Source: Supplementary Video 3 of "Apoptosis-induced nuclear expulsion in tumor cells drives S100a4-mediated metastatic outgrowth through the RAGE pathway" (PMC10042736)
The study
The authors treat mouse and human cancer cell lines with cell death-inducing reagents, film their chromatin by time-lapse microscopy, and ask what happens to the chromatin of dying tumour cells and whether it affects live tumour cells nearby.

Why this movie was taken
Similar movies were made in mouse 4T1 breast cancer cells, and this one extends the test to a human line. The cells are MDA-MB-231-LM3, a lung-metastatic derivative of the human breast cancer line MDA-MB-231 (the caption heading and the main text say so, although the caption body says 4T1). They were serum-starved and treated with Raptinal, a cell death-inducing drug. Green is H2B-GFP, a tagged histone that marks chromatin. There is a single panel, with no untreated control in view. The printed clock runs from 00:00 to 15:30, read here as hours:minutes, which gives about 10 min per frame over 94 frames. When the drug was added relative to 00:00 is not stated. Scale bar 20 µm.

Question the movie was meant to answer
What happens to the shape, area and brightness of the chromatin in individual human cancer cells over time under Raptinal?

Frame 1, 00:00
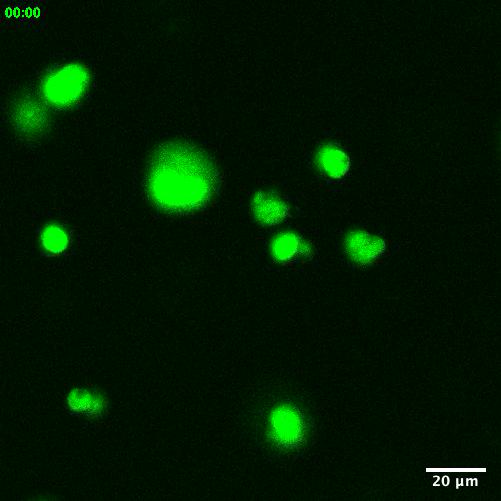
Each cell's chromatin is DNA wrapped around histone octamers, and H2B-GFP built into those octamers reports where the chromatin lies and how densely it is packed. In a healthy interphase cell, the lamina and nuclear envelope hold it in a smooth oval. In other work, Raptinal makes mitochondria release cytochrome c within minutes to hours, activating caspase-9 and then caspase-3. Caspase-3 cuts lamins and frees the nuclease CAD, so chromatin usually condenses and fragments. The experiment asks whether these human cells stop there, or whether their chromatin later swells, spreads or leaks out.

The population is already mixed and probably partly into the death response. Several nuclei are only about 10–13 µm across, smaller than I would expect for spread MDA-MB-231 cells, and some are notched or lobed, consistent with condensation or early fragmentation. Serum starvation, cell rounding or naturally irregular tumour nuclei could contribute. The largest cell holds a dense, indented chromatin mass to one side of a dimmer, rounded area about 23 µm wide. That dimmer signal may be H2B-GFP in the cytoplasm, either unincorporated or leaked, or out-of-focus chromatin. The signal is saturated in the brightest nuclei, hiding internal texture. With no earlier frame or membrane marker, neither the timing of death nor membrane integrity can be judged.

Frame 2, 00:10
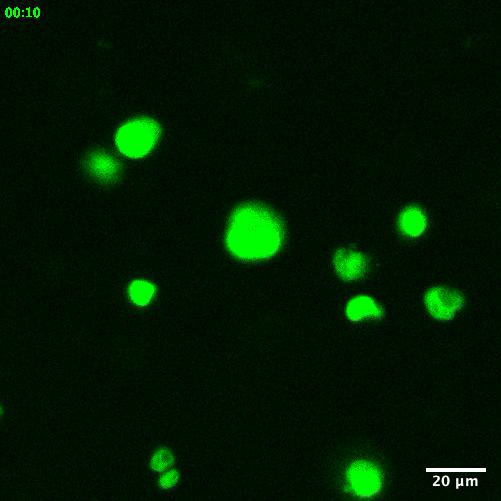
The chromatin stays in compact, separate bodies, with no clear spreading into the medium. All the cells move together by about 30 µm, so this is a shift of the field rather than migration, and a change of focus probably came with it.

In the largest cell, dense H2B-GFP now fills most of a profile about 20 µm wide, where it had sat to one side. Chromatin may be decondensing or redistributing inside a weakened nucleus, but rotation or refocusing could do the same within 10 min. This makes out-of-focus chromatin a likelier source of the earlier dim area than leaked histone, without proving it.

The bilobed nucleus now resolves into two bodies, each about 7–8 µm across. That fits nuclear fragmentation after lamin cleavage, although lobes already present may simply have turned into view. A notched nucleus shows a brighter rim around a dimmer interior, possibly chromatin collecting at the envelope, as in early apoptosis, or a nucleolus or fold coming into focus.

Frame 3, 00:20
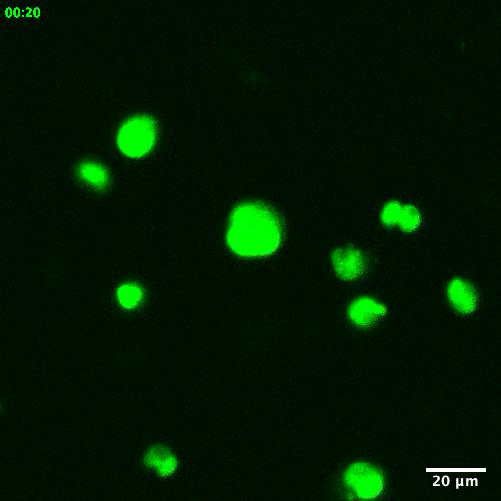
The chromatin remains packed in compact bodies with no spreading, but several nuclei change outline within 10 min. A round nucleus about 10 µm across now shows two joined lobes, each roughly 7–8 µm wide. Caspase-driven lamina breakdown could let chromatin pinch apart like this, but an already lobed nucleus turning side-on would look the same. A neighbouring bean-shaped nucleus has become rounder, with a blunt knob a few micrometres wide, possibly chromatin herniating through a weakened envelope.

Rotation deserves weight because some cells shift by about 4–6 µm while others stay put, as loosely attached, rounded cells would. The notched nucleus now appears as a smooth, evenly bright oval, which weakens the case for chromatin collecting at its envelope. The two bodies I read as fragments now overlap in one notched profile, so complete separation was not established. The largest cell's chromatin stays broad, with a clearer side notch, and shows no further swelling.

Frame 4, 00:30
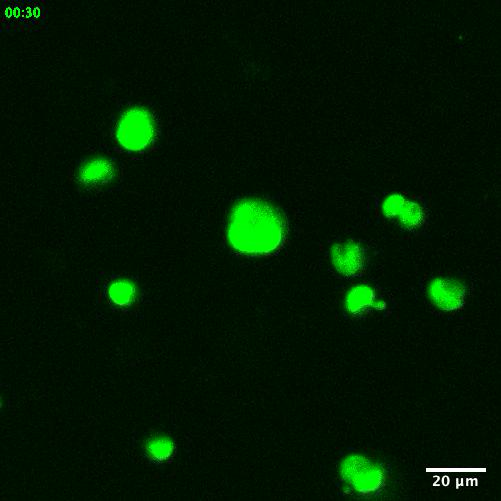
In one nucleus, chromatin is probably budding out through a weakened envelope. The blunt knob seen 10 min ago is now a bead about 3 µm across, joined to the main body by a thin neck. Caspase-cut lamina could let chromatin herniate like this, with actomyosin contraction pulling on it. Rotation could also expose an existing neck, but the main body looks slightly smaller and brighter too, so condensation is plausible.

The large nucleus near the scale bar, almost round at 00:20, now shows two joined lobes. This may be nuclear lobing, but its blurred edge has sharpened too, so a better-focused or turned view could have revealed them.

Other cells argue for caution. One elongated nucleus has swung its long axis by roughly a right angle, and the smooth oval at 00:20 now shows a dense crescent beside a dimmer region. I gave that smooth view too much weight as evidence against uneven chromatin: the asymmetry may have been hidden by orientation. The paired lobes remain joined, while a notched nucleus now looks like one compact body, so neither shows completed fragmentation. The largest cell's chromatin has not enlarged, and no cell shows release into the medium.

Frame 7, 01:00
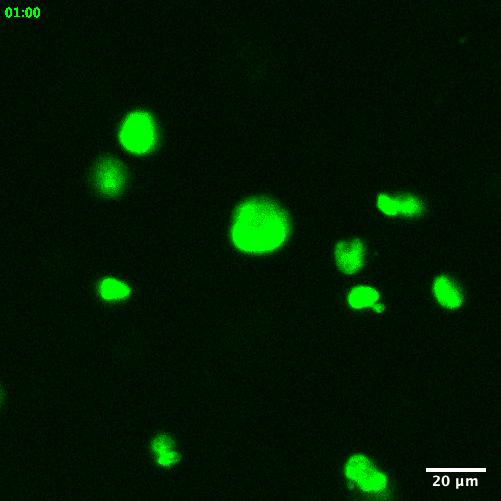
Forces on the nucleus, or turning of loosely held cells, are reshaping compact chromatin without yet dispersing it. One round nucleus about 9 µm across becomes pear-shaped, draws out a tapered tail by 00:50, then shortens to a blunt wedge by 01:00. Actomyosin squeezing or pulling a softened nucleus would fit this brief deformation; rotation alone could mimic it.

Another compact nucleus opens by 00:40 into a dim rounded part beside a small lobe with bright edges, then shows two joined, patchy lobes at 01:00. Chromatin may be gathering along the envelope as that nucleus fragments, though a fold turning into view is possible. A third broadens from an oval to a dimmer disc, but its blurred edge makes focus loss as likely as decondensation.

The 3 µm bud stays attached without growing and its parent body is no longer shrinking, so my case for progressive budding and condensation weakens. The paired lobes stay joined, and the largest cell's chromatin holds at about 20 µm.

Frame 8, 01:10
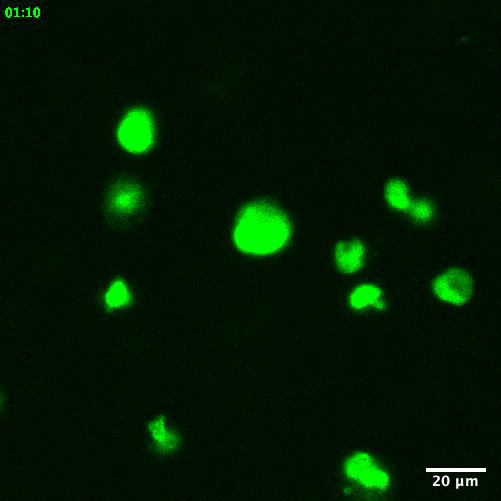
Chromatin in one cell now lies in two rounded lobes, each roughly 8–10 µm across, meeting at a narrow waist. Their centres are about 10 µm apart, up from 7–8 µm at 01:00. This fits a nucleus with a weakened lamina being pinched in two, but the pair also turned, so a more side-on view could account for some of the gain, and the lobes still touch.

A nearby compact oval becomes a rounder profile about 13 µm wide, with a dimmer interior and brighter rim. Its chromatin may be loosening or gathering at the envelope; a flattened nucleus turning face-on could look the same.

The dim disc has drifted about 9 µm and fades into a symmetrical halo, favouring a loose cell leaving focus over decondensation. The wedge-shaped nucleus has reoriented its point and sharpened a second corner, so it is probably turning and perhaps still being deformed. The bud remains attached, and the largest cell's chromatin stays near 20 µm. Widespread chromatin dispersal has not begun.

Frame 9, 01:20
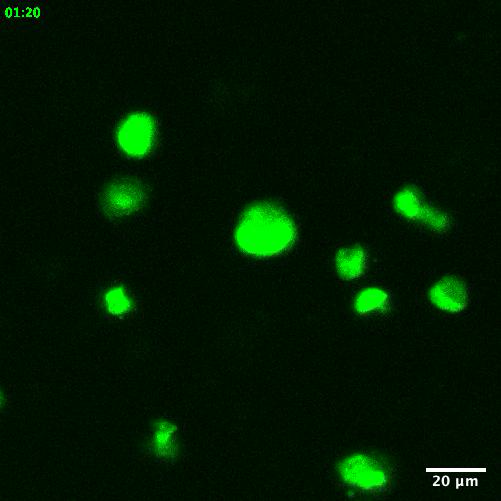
One nucleus's two chromatin lobes are still connected, and the link has become more obvious rather than thinner. The narrow waist at 01:10 is now a broad, dimmer bridge running into a tapered arm, while the other lobe stays bright and compact. Chromatin may be drawn out through a weakened lamina, but turning or tilting of the dimmer lobe out of focus could produce the same view. This weakens my reading of progressive pinching in two.

The nucleus with the bright rim now carries most of its dense chromatin in a crescent along one side. Caps against the envelope are typical of early apoptosis, but its width is little changed at about 12–13 µm, so loosening looks less likely. The attached bud has become a blunt corner with faint signal beside it, probably turned partly from view.

The dim disc looks broader and flatter, about 15 µm across, though focus still confounds swelling. The largest cell's chromatin remains near 20 µm, and no chromatin is visibly dispersing.

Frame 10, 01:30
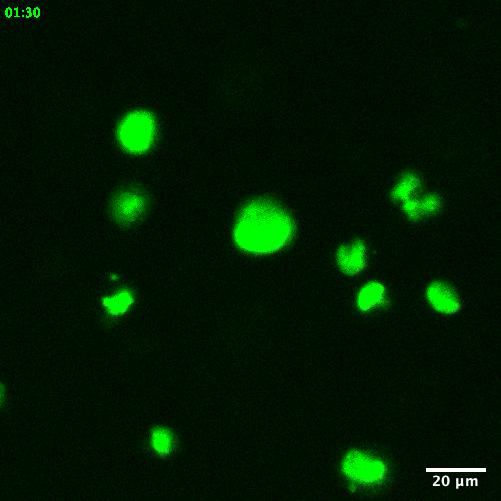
One nucleus now shows its chromatin in three joined lobes, each about 6–9 µm across, where a compact lobe and tapered arm lay 10 min ago. This strengthens the case for nuclear fragmentation through a failing lamina. The lobes also lie differently, so the arm may have been two lobes overlapping, and turning rather than fresh cleavage could have revealed them. Their lower peak brightness could mean thinner chromatin or loss of focus.

The wedge-shaped nucleus has a chromatin speck, about 3 µm wide, lying a few micrometres beyond its edge. It could be a pinched-off fragment held in a bleb or apoptotic body, or one that drifted into focus. A small neighbouring nucleus has a deeper cleft, while the patchy two-lobed nucleus now looks like one compact oval of about 8 × 10 µm.

The crescent-bearing nucleus has narrowed to a brighter oval, making my envelope-cap reading less secure than simple turning. The dim disc has narrowed too, arguing against sustained swelling. The largest cell's chromatin remains near 20 µm.

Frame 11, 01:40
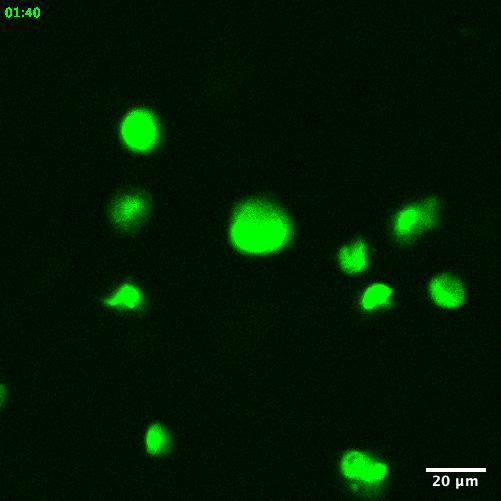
The dying nuclei keep changing profile as cells turn, and possibly as they contract, but their chromatin stays packed. The three-lobed nucleus now shows one dense lobe, about 7 × 9 µm, beside a dim, blurred partner. Lobes are unlikely to fuse and fade this fast, so most have probably turned out of focus; I leaned too hard on the three-lobed view as evidence of advancing fragmentation.

The wedge-shaped nucleus again draws out a tapered tail, about 5 µm long. This recurrence suits intermittent actomyosin pulling on a softened nucleus, though rotation could expose a fixed point. Its nearby speck is no longer visible, so a free fragment remains unproven.

The crescent-bearing nucleus is again round and dimmer at about 12 µm, which favours a flattened body rocking between views over swelling. Near the scale bar, one lobe of a large nucleus shows a bright rim around a dimmer spot, possibly chromatin at the envelope or a nucleolus. The largest cell's chromatin is essentially unchanged.

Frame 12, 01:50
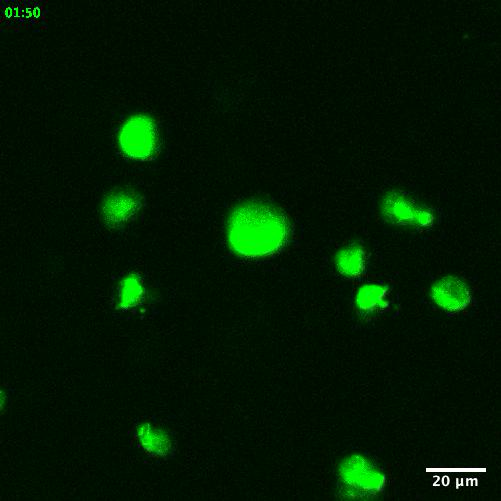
Small projections and specks of chromatin now accompany two compact nuclei, consistent with fragmentation at their edges while the bulk stays condensed. The wedge-shaped nucleus has swung upright and its tail is now a short corner, with a speck about 2 µm wide just beyond its edge. A speck lay near this nucleus at 01:30, so its return makes a fragment held in a bleb or apoptotic body more likely than passing debris, though it may not be the same one. The nucleus that carried the bud shows two short prongs with a fainter speck beyond them, perhaps chromatin herniating through a weakened envelope.

The formerly three-lobed nucleus shows a small bright bead, about 5 µm across, joined to a larger, dimmer lobe, so its lobes were hidden at 01:40, not lost. The patchy two-lobed nucleus also regains its bright-edged lobe, which favours turning over fresh cleavage. The largest cell's chromatin and the dim disc barely change, and widespread dispersal is still absent.

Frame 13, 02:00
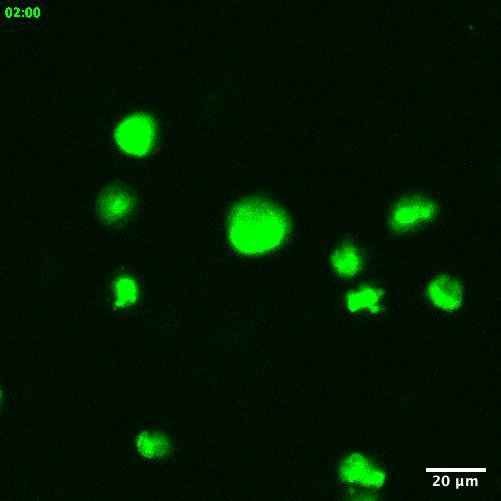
The bud-bearing nucleus has become the clearest case of chromatin being deformed from several sides. Its two prongs persist, and the formerly rounded opposite side is now squared off with a blunt corner, so the dense chromatin forms a knobbly body about 12–13 µm wide, up from about 11 µm. Chromatin may be bulging through several weak points in a failing envelope, or be squeezed by cortical blebbing. Turning could reveal some corners, but the prongs' persistence makes real projections more likely. The faint speck beyond them is no longer visible, so shedding is unproven.

The crescent-bearing nucleus again packs its chromatin around a sharper, dimmer notch. Its return suggests a real chromatin-poor region that comes and goes with orientation, so I discounted the crescent too far at 01:30.

The formerly three-lobed nucleus blurs into a dense core and adjoining lobe, probably by turning and defocus. The wedge-shaped nucleus is more compact, with only a faint point of chromatin left just beyond its edge. The largest cell's chromatin is unchanged, with no dispersal anywhere.

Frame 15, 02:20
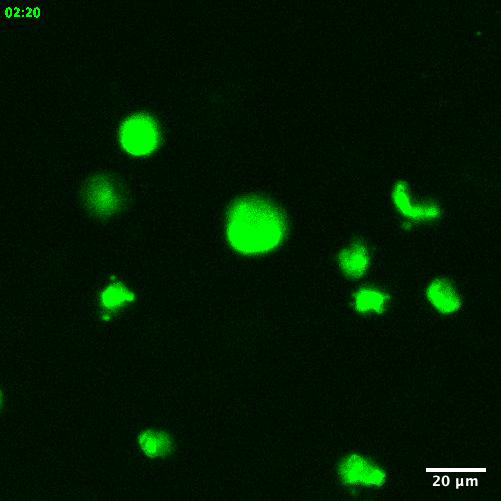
Chromatin is being drawn into bent lobes and small satellites in several cells, which strengthens the case for nuclear fragmentation without dispersal. The formerly three-lobed nucleus opens by 02:10 into two lobes joined by a narrow bridge, then shows a sharp V with arms about 8–10 µm long and 4–5 µm wide, plus a small speck at the bend. Refocusing or turning probably revealed much of this shape, but a nucleus held by an intact lamina would be unlikely to look this way.

The wedge-shaped nucleus carries a bead at one corner at 02:10, then specks about 2–3 µm wide on opposite sides and a blunt bulge. Blebbing may be carrying pinched-off chromatin outward. The bud-bearing nucleus keeps several knobs, though their arrangement shifts.

The dim disc briefly resolves into an 11 µm ring, possibly chromatin lining the envelope, then blurs to about 15 µm, favouring focus over swelling. The largest cell's chromatin is essentially unchanged.

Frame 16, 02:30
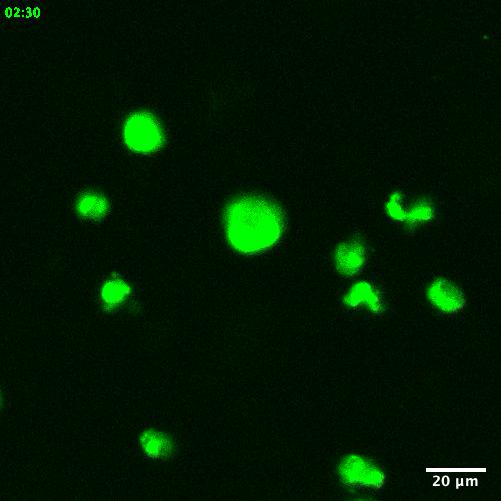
Chromatin in two nuclei is folding and constricting further while staying dense, as expected if caspase-cut lamina no longer holds a smooth outline. The bud-bearing nucleus, a squared, knobbly body at 02:20, is now a chevron about 13 µm wide: the shallow gap between its two lower prongs has become a deep bay between two thick arms. Blebbing or actomyosin pulling could have drawn the arms out, although tilting could exaggerate the bay.

The V-shaped nucleus now has a hooked lobe and a plumper one joined by a thinner, dimmer bridge. This suits continuing constriction, but the lobes have not separated and turning could also narrow the link. Its speck has given way to a faint haze, so shedding remains unproven.

The wedge-shaped nucleus looks rounder, with a small satellite and a faint hazy patch a few micrometres wide just outside it. That patch is much dimmer than the chromatin, so it may be label that has leaked into the cytoplasm or a bleb, or a fragment out of focus. The dim disc sharpens into a patchy body about 11 µm across with no surrounding signal, which further favours focus over swelling. The largest cell's chromatin stays near 20 µm, and none disperses.

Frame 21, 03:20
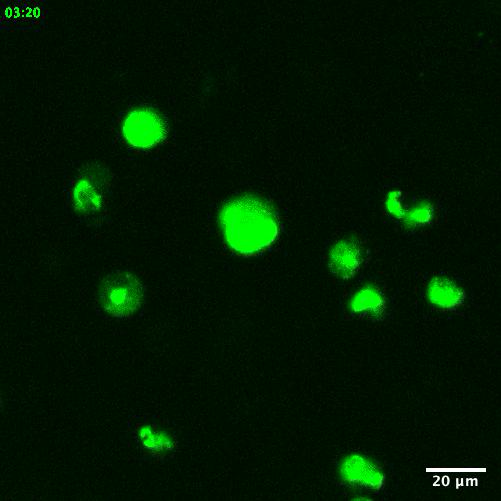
Two dying cells redistribute their chromatin label, the first convincing changes beyond condensation. The former dim disc opens by 02:40 into a horseshoe about 10–12 µm across beside a faint round area that was absent at 02:30; the faint area's total signal rises by about half by 03:20. The horseshoe is sharp, so label has probably leaked past a broken envelope rather than blurred.

The wedge-shaped nucleus follows. It was still compact at 02:50; by 03:00 H2B-GFP filled a disc around it, which by 03:20 is about 16 µm wide with a dense core only 5–6 µm across. The cell's total signal hardly changes, so label has moved, not been lost. Its fairly even filling and round edge suggest that a membrane still confines the material. Probably the nuclear envelope failed and cut chromatin or freed histone spread through a rounded, perhaps swelling cell. Charge loss on histones could help: in other work, tumour-cell apoptosis leads Padi4 to citrullinate histones before nuclear expulsion (PMC12317086). Neither that nor DNA cutting is reported here, and H2B-GFP cannot tell DNA from detached histone. Nothing shows release into the medium.

The chevron's bay has largely closed, weakening steady arm extension. The V's lobes remain joined, and the largest cell's chromatin stays near 20 µm.

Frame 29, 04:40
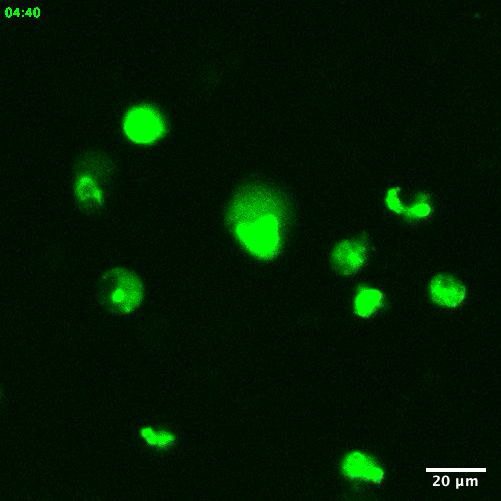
The largest cell has abruptly rearranged its H2B-GFP after hours of little change. At 04:20 dense signal still filled about 20 µm; at 04:30 it is a heart-shaped mass about 15 µm across, capped by a dim dome about 23 µm wide, and both persist at 04:40. Chromatin may have condensed as the nuclear envelope failed, with histone or cut chromatin entering a swelling cell body or bleb; the whole profile lengthens from about 22 to 28 µm while its total signal shows no loss. In the authors' 4T1 cells under Raptinal, where cell outlines are visible, domes like this are clear, thin-edged round bodies swelling out beside a granular cell remnant. However, a dense, indented mass beside a similar dim area was present at 00:00, so turning could have re-exposed an existing arrangement, and my 00:10 preference for out-of-focus chromatin now looks less secure.

The disc-filling cell holds at about 16 µm with a core still 5–6 µm across, while its outer label becomes uneven and leaves one sector dark. This suggests redistribution within a persisting boundary rather than continued swelling. The horseshoe's faint area grows by about a third, so label is still entering it or it is swelling. The V's lobes stay joined as its arms curl into a U. No chromatin visibly disperses into the medium.

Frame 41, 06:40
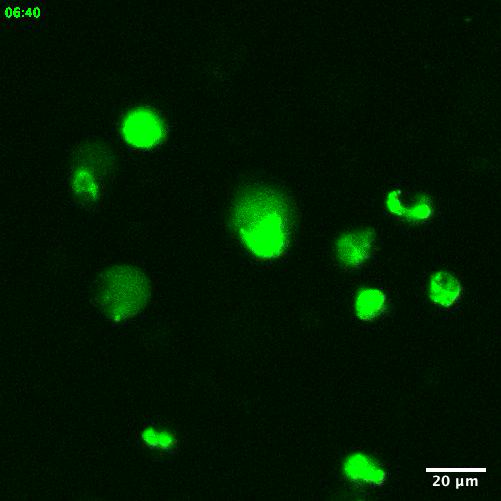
The disc-filling cell has lost its last dense chromatin core, so its chromatin is probably decondensing or breaking up inside a still-confined body. The core was still 5–6 µm across at 05:00, shrank sharply from 05:10 and was gone by about 05:30. H2B-GFP then filled the formerly dark sector, the surrounding label rose by nearly half, and the cell's total signal stayed constant, so the core's label moved outward instead of being destroyed or leaving focus. The profile began widening as the core dissolved, from about 16 to 19 µm. Nuclease cutting, histone modification or proteolysis could free the material, and the freed polymer or a failing plasma membrane could draw in water. A small speck at the edge remains condensed. I was too quick at 04:40 to set continued swelling aside.

The largest cell keeps its dense mass and dim dome for two hours, so this is a stable arrangement rather than a passing view. The small nucleus below the U-shaped lobes becomes patchy with dark gaps, possibly chromatin clumping. The patchy nucleus beside the oval one loosens gradually, widening slightly and losing peak brightness without losing total signal. The U-shaped lobes stay joined, and the other compact nuclei stay dense, so the response is markedly unsynchronised.

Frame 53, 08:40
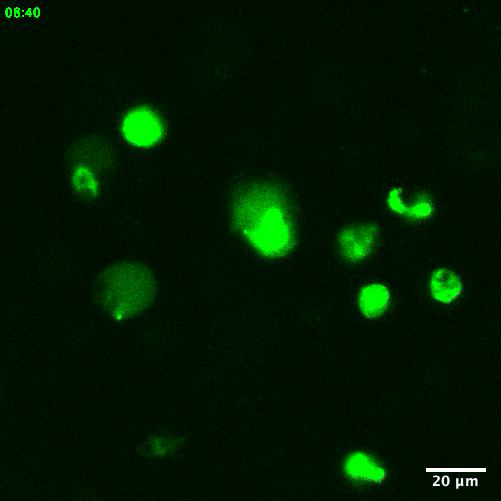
One cell's condensed chromatin has burst and shed H2B-GFP into the medium, probably because the membranes confining it ruptured. A small, isolated nucleus held its chromatin in two bright beads, which became tighter and more distinct until 08:00. At 08:10 both beads have spread into dim, ragged lobes, and a faint cloud surrounds them, falling off with distance to about 25 µm and stronger on one side. The cloud is almost gone by 08:20, as expected if soluble histone or short chromatin pieces diffuse away. The cell's total signal drops by at least 40% in this step and by three-quarters by 08:40, leaving a ragged patch about 16 µm long. Neighbours stay sharp and steady, so neither focus nor illumination explains it. In other apoptotic cells left uncleared, the plasma membrane fails later, as secondary necrosis (PMC10657445); water and ion entry could then decondense cut chromatin. No membrane marker tests this here.

Unlike the disc-filling cell, this one has no round edge to hold its label. The disc-filling cell swells slowly, from about 19 to 20 µm, keeping its edge speck and its total signal. The horseshoe's faint surround also enlarges slightly. The largest cell keeps its dome, and the remaining compact nuclei stay dense, so release does not follow condensation on a fixed schedule.

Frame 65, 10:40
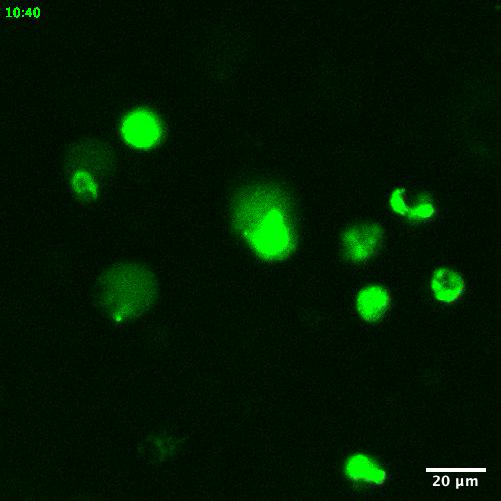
The ruptured cell keeps losing H2B-GFP, while most of the other dying cells seem to have reached a plateau. Its ragged patch stays in place and about 16 µm long but fades steadily to a few faint strands, losing about two-fifths of what remained at 08:40. Cut chromatin or freed histone may be diffusing away from a more tangled, anchored remnant. Photobleaching alone is unlikely, because the similarly dim disc-filling cell keeps nearly all its signal. The patch stays put, which makes partial detachment less likely. No cloud forms around it now, so loss is probably a slow seep that dilutes below detection, unlike the burst at 08:10.

The compact oval nucleus below the patchy one grows from about 10 × 12 to 11 × 13 µm, and its saturated interior becomes grainy. Its chromatin may be starting to loosen as water enters, but the change is small and slight refocusing could contribute.

The disc-filling cell holds near 20 µm, so its swelling has slowed greatly, probably because a remaining boundary still retains the label. The largest cell's dome, the horseshoe and the U-shaped lobes persist: condensed chromatin can remain stable for hours.

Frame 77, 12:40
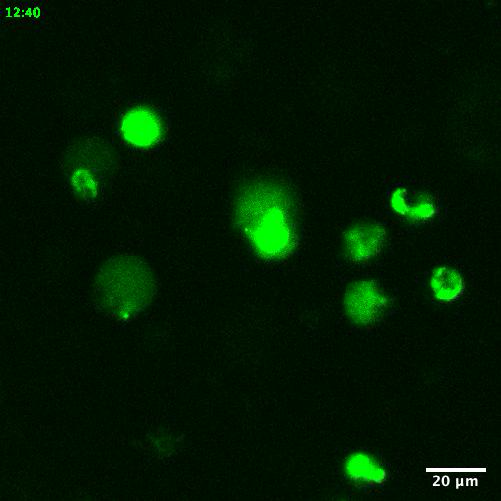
Another cell's condensed chromatin has abruptly loosened. The compact oval nucleus that turned grainy by 10:40 drops sharply in H2B-GFP brightness by 11:00 and widens to a body about 14–15 µm across, with a short pointed projection on one side. It then holds this form through 12:40. The earlier graininess and slight growth were therefore probably the start of decondensation, more than refocusing. A step followed by a plateau suggests that a barrier failed: ions and water may have entered and relaxed the chromatin until a remaining membrane or its own tangled structure stopped it. The projection could be chromatin pushing through a local breach. Turning is possible, but neighbours stay sharp. Unlike the ragged remnant, this chromatin does not keep fading, so decondensation need not mean wholesale release.

The disc-filling cell stays near 20–21 µm as its label becomes more even, while the ragged remnant fades slightly further. The largest cell's dome, the U-shaped lobes and the other dense nuclei barely change, so decondensation remains cell-by-cell.

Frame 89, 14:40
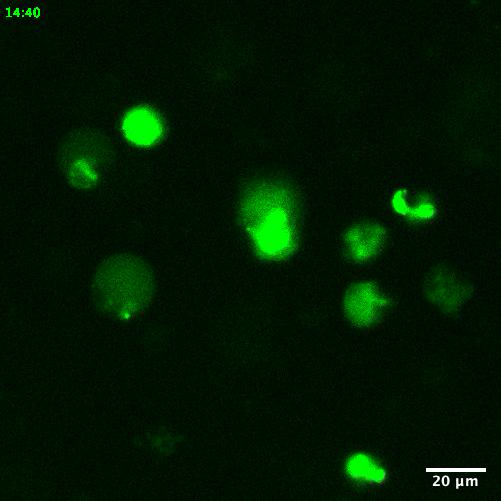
The chromatin of another cell has burst out of its compact form, probably when a weakened envelope and plasma membrane gave way. At 12:50 the small nucleus below the U-shaped lobes still held dense, rim-weighted H2B-GFP about 11 µm across. At 13:00 the label fills a dim, mottled, uneven-edged patch about 17 µm long, covering roughly one and a half times the area. Ion and water entry would relax packed chromatin this quickly, and earlier nuclease cutting or histone modification could ease its spread. The cell's total signal falls by about a third in this one step, more than in-plane spreading can explain, so label probably left the cell, although some may have spread out of the focal plane. The surrounding background rises only marginally at 13:00, so no convincing cloud marks its escape. The irregular outline and sharp neighbours argue against defocus as the cause.

The patch then fades through 14:40 without widening, to less than half its original signal, so histone or cut chromatin may still be escaping, as in the first ragged cell. The decondensed oval beside it holds its signal, which suggests better retention there and makes bleaching an unlikely full explanation.

The horseshoe becomes a dense bar beside a dim lobe by 14:00 and drifts with its faint surround, so the whole body has probably turned. The other cells barely change.

